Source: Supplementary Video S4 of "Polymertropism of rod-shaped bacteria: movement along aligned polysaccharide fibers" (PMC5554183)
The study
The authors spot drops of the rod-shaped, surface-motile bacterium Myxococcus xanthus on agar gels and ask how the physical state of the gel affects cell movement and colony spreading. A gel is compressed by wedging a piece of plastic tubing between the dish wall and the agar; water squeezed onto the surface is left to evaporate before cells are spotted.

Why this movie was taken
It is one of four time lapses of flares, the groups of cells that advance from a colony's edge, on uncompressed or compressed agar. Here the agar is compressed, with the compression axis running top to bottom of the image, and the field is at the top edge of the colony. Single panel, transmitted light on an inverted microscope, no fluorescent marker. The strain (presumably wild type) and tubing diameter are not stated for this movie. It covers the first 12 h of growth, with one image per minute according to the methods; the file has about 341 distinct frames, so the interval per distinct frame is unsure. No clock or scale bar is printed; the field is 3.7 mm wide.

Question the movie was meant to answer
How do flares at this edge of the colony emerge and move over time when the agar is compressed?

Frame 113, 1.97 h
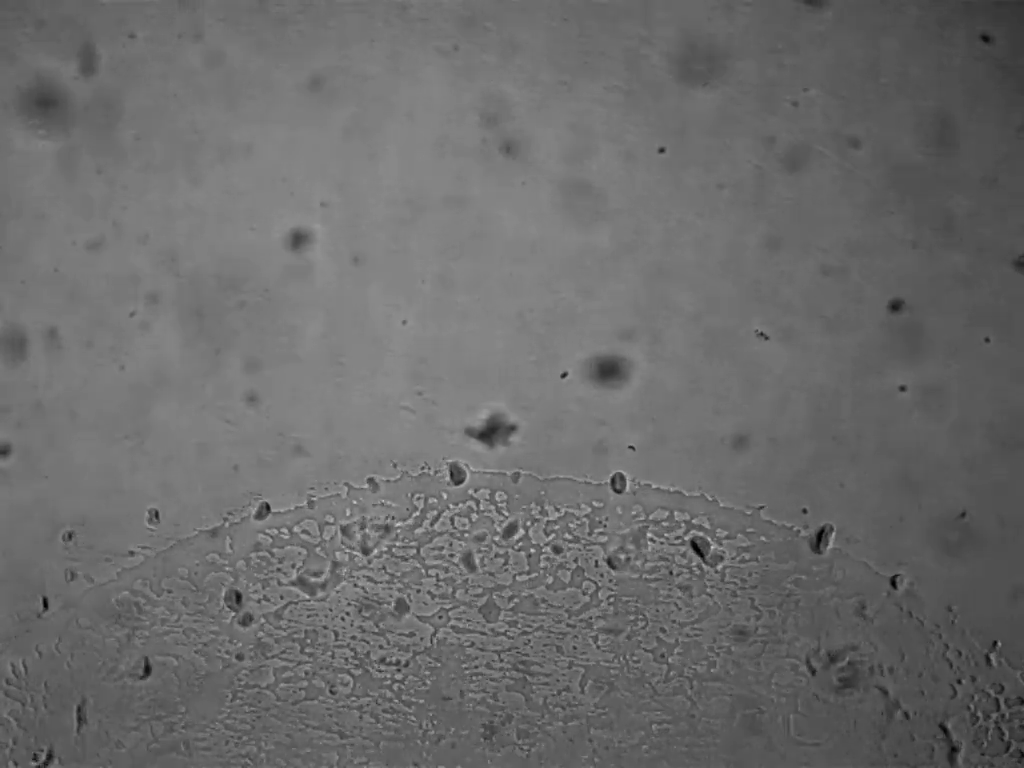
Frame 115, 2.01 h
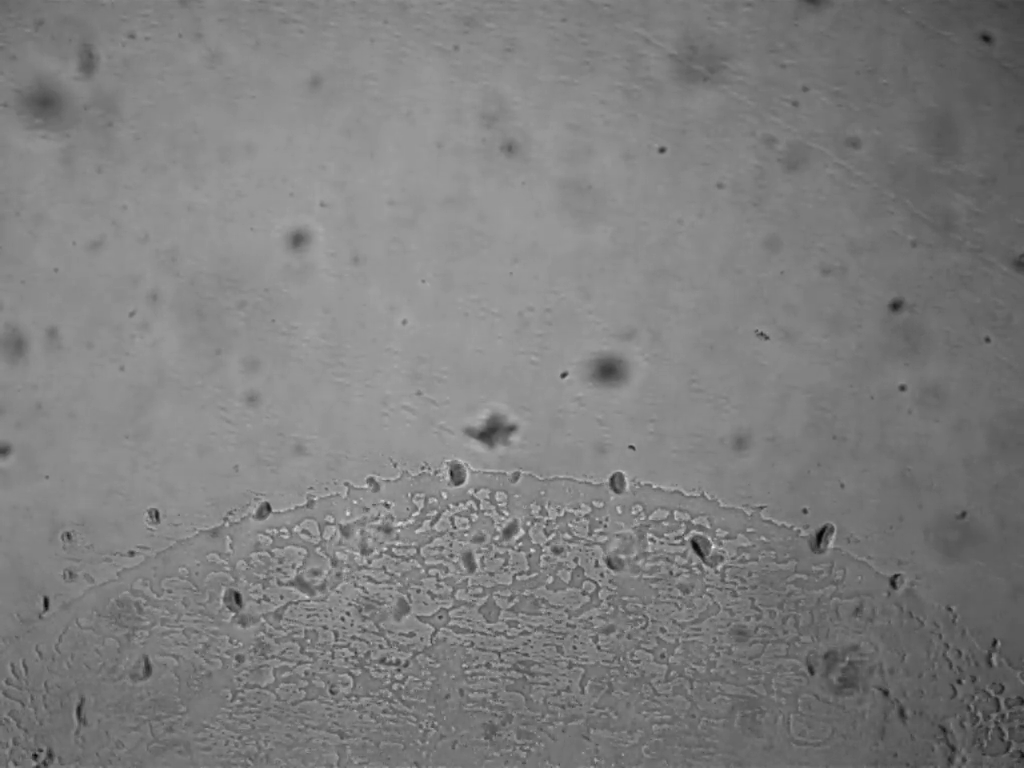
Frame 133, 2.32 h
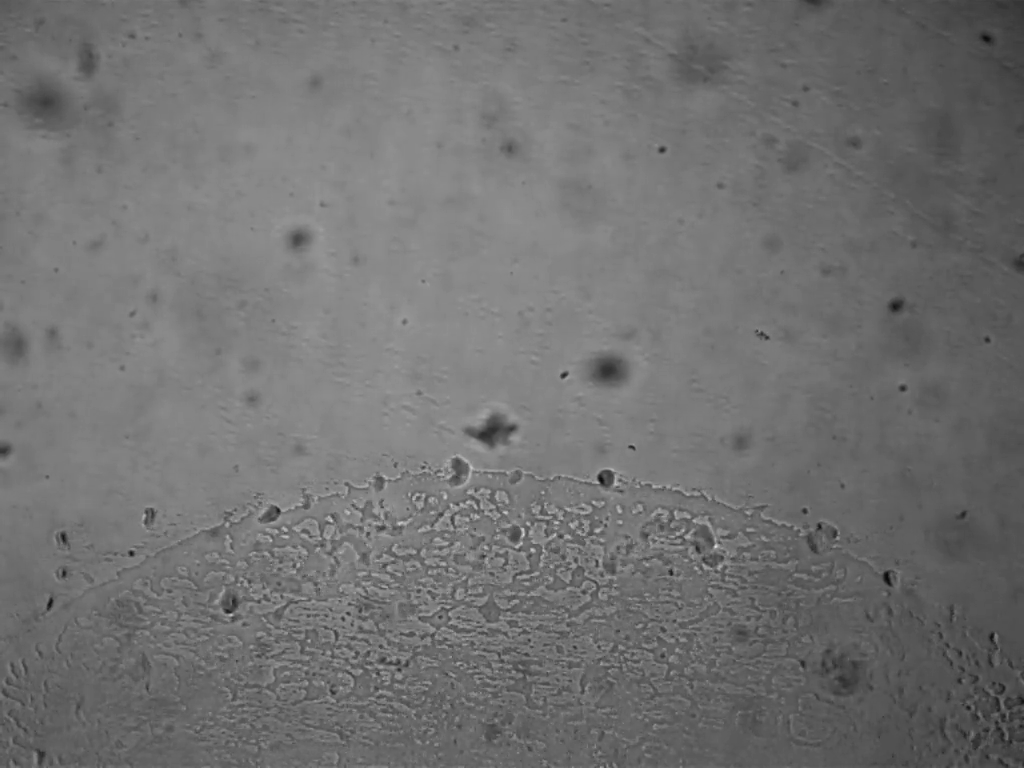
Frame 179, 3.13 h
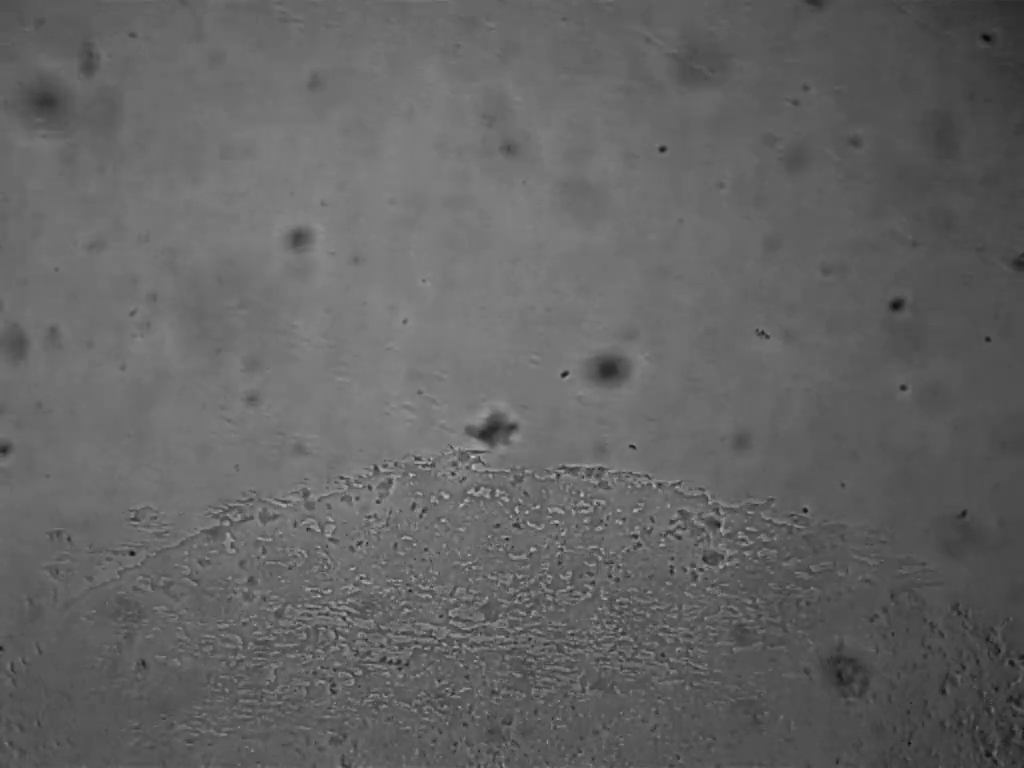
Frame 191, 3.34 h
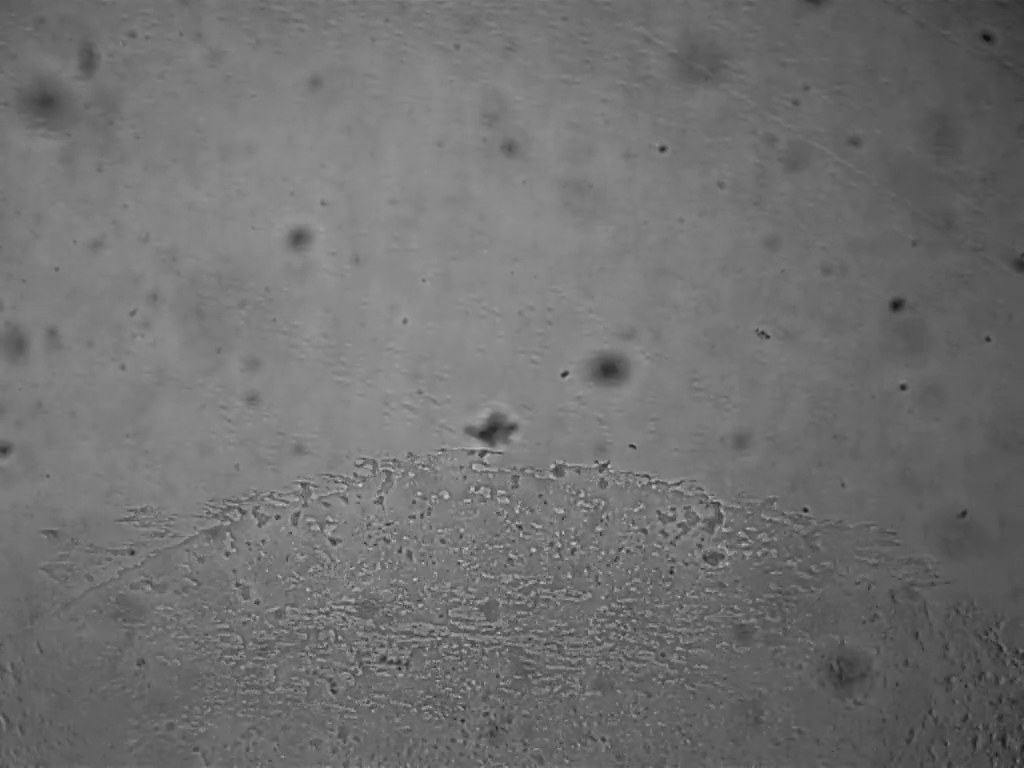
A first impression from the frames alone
Field-wide switch from aggregated to dispersed, guided cells within under an hour. Seen: between about 2.3 and 3.1 h the margin knots flatten or break up, the coarse internal network becomes fine speckle and sideways strands, the smooth band between margin and network fills with fragments, and the first sideways streams leave the edge. Clusters not touching the colony also loosen into streaks in the same window. Inference: such different groups changing together points to a shared cue, such as loss of the surface liquid film, gel relaxation, or cells leaving lag with changed motility, slime or adhesion. Purely local crowding would not predict that detached clusters join in. The notes describe the parts but not the near-synchrony.

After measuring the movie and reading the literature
Early bacterial knots dissolve inside before the rim
In one filmed colony of Myxococcus, knots of cells formed and dissolved within about three hours of the start of the film, and those inside the colony mostly went before those at its rim or just outside, so this was not one field-wide switch.

The first reader saw the young colony change from knotted to dispersed between 2.3 and 3.1 h and inferred one shared cue. The change is real; the field-wide synchrony is not. The cause is untested: there are no replicate colonies, mutants, drying series or resolved cells.

Cells gather into dark knots inside the colony, on its rim and just outside it, and all 22 hand-followed knots then dissolve. The reader's window suits the outer knots: 9 of 11 rim or detached knots reached half contrast in it. Only 1 of 11 interior knots did, their median being 2.04 h (p=0.0009). An automated detector put 13 of 52 dark blobs in the window, again with interior ones earlier (rho -0.71), though that set includes network pieces and early streams.

The coarse network also lacks a common moment. Its pattern lost persistence between 2.5 and 4.2 h, with 36% of tiles in the window. Brightness dips near 3.1 h, but measures were normalised, background correlation stayed high and dirt changed little beside the knots.

Several results limit my own reading. Interior knots show no depth trend among themselves, and the network is latest in the middle of the field, so I do not claim an outward wave, only that most interior knots went before the rim. Two interior knots fell at 2.29 h, barely outside the window. Some traces rebound, and two seeds sit on the boundary of their class. Seeds were not blind. Sideways texture is visible early but numerically weak, and it strengthens in one band during the window, as the reader saw.

Of three other movies, one loosely repeats it: uncompressed S1 shows knots forming and vanishing, interior generally earlier, with wide scatter. In uncompressed S2 rim knots grow into flares, and in compressed S3 detached clusters survive while the colony beside them changes. Compression is thus neither required nor sufficient in these four movies.

The best reading is a transient clustering phase that ends locally. Depth and knot strength each predicted timing, formation time did not, but one colony cannot separate depth from density. Recovering motility, slime or adhesion is inference; a residual film remains possible although Methods say surface water was evaporated first.

The paper's text, Figure 1, Supplementary Fig. S1 and legends do not report this. The nearest opened paper describes dispersal of starvation aggregates, slower and favouring small ones. What is left is early, interior-first loss of vegetative knots in one colony, a modest lead.

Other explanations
1. Synchronous field-wide cue (first reader). For: 9 of 11 rim and detached knots share the window. Against: 1 of 11 interior knots, 13 of 52 automated blobs and 36% of network tiles do. About 0.1 in strict form. A slow shared cue with position-dependent response is not excluded and is part of the graded reading.
2. Residual liquid film lost at different times. For: dark out-of-focus bands clear within 0.3 h (opening sheets), possibly moisture. Against: surface water was evaporated before spotting; no film is visible; a drying drop would be expected to dry first at its thin rim (inference). Untested; about 0.2 as a contributor.
3. Gel relaxation after compression. Against: S1 on uncompressed gel shows knots forming and going; text says plates stood overnight after compression. About 0.04.
4. Focus or illumination. Against: background correlation stable, dirt changes small beside 50-90% knot losses, losses ordered in space. About 0.05.
5. Size rule of starvation aggregates, small ones dispersing. Against: stronger knots went earlier here, rho -0.58, though strength and depth are confounded. About 0.05.

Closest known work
Nearest: PMC10654071 (passages opened), dispersal of some M. xanthus starvation aggregates. Same: aggregates form, then some dissolve. Differs: starvation development, dispersal from about 11.5 h over 8 h, smaller aggregates preferentially. Left as new: 22 of 22 followed knots dissolving in the first 3 h on nutrient gel, interior before rim, in one colony.
PMC4928896 (passages opened): density-dependent lag before S-motile expansion, modelled through EPS. Same: slow start. Differs: expansion only, no knots.
PMC8570273 (passages opened): swarms over 25 h, flares on 1.0% and 1.5% agar; transient early knots not mentioned in those passages.
PMC12368150 (passages opened): under starvation, streams rise and fall before aggregates appear, the opposite sequence.
PMC5554183 (source): cites Fontes and Kaiser that cells reorient within minutes of compression, so guidance need not begin at 2.3 h.

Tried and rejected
Region-wide fine/coarse texture ratio: gradual changes with different onsets, no common step; its correlation panel failed. Fixed-threshold blob linking fragmented tracks and mixed in dirt; replaced by half-peak timing. Rerun kymographs worked for correlation, but bright-speckle density saturated. Fixed 0.4 correlation threshold gave invalid early crossings in low-texture tiles; replaced by each tile's own half-fall. Fixed knot lifetime: formation time did not predict break-up time. Outward travelling wave: dropped, because interior knots show no depth trend and the network is latest in the middle.

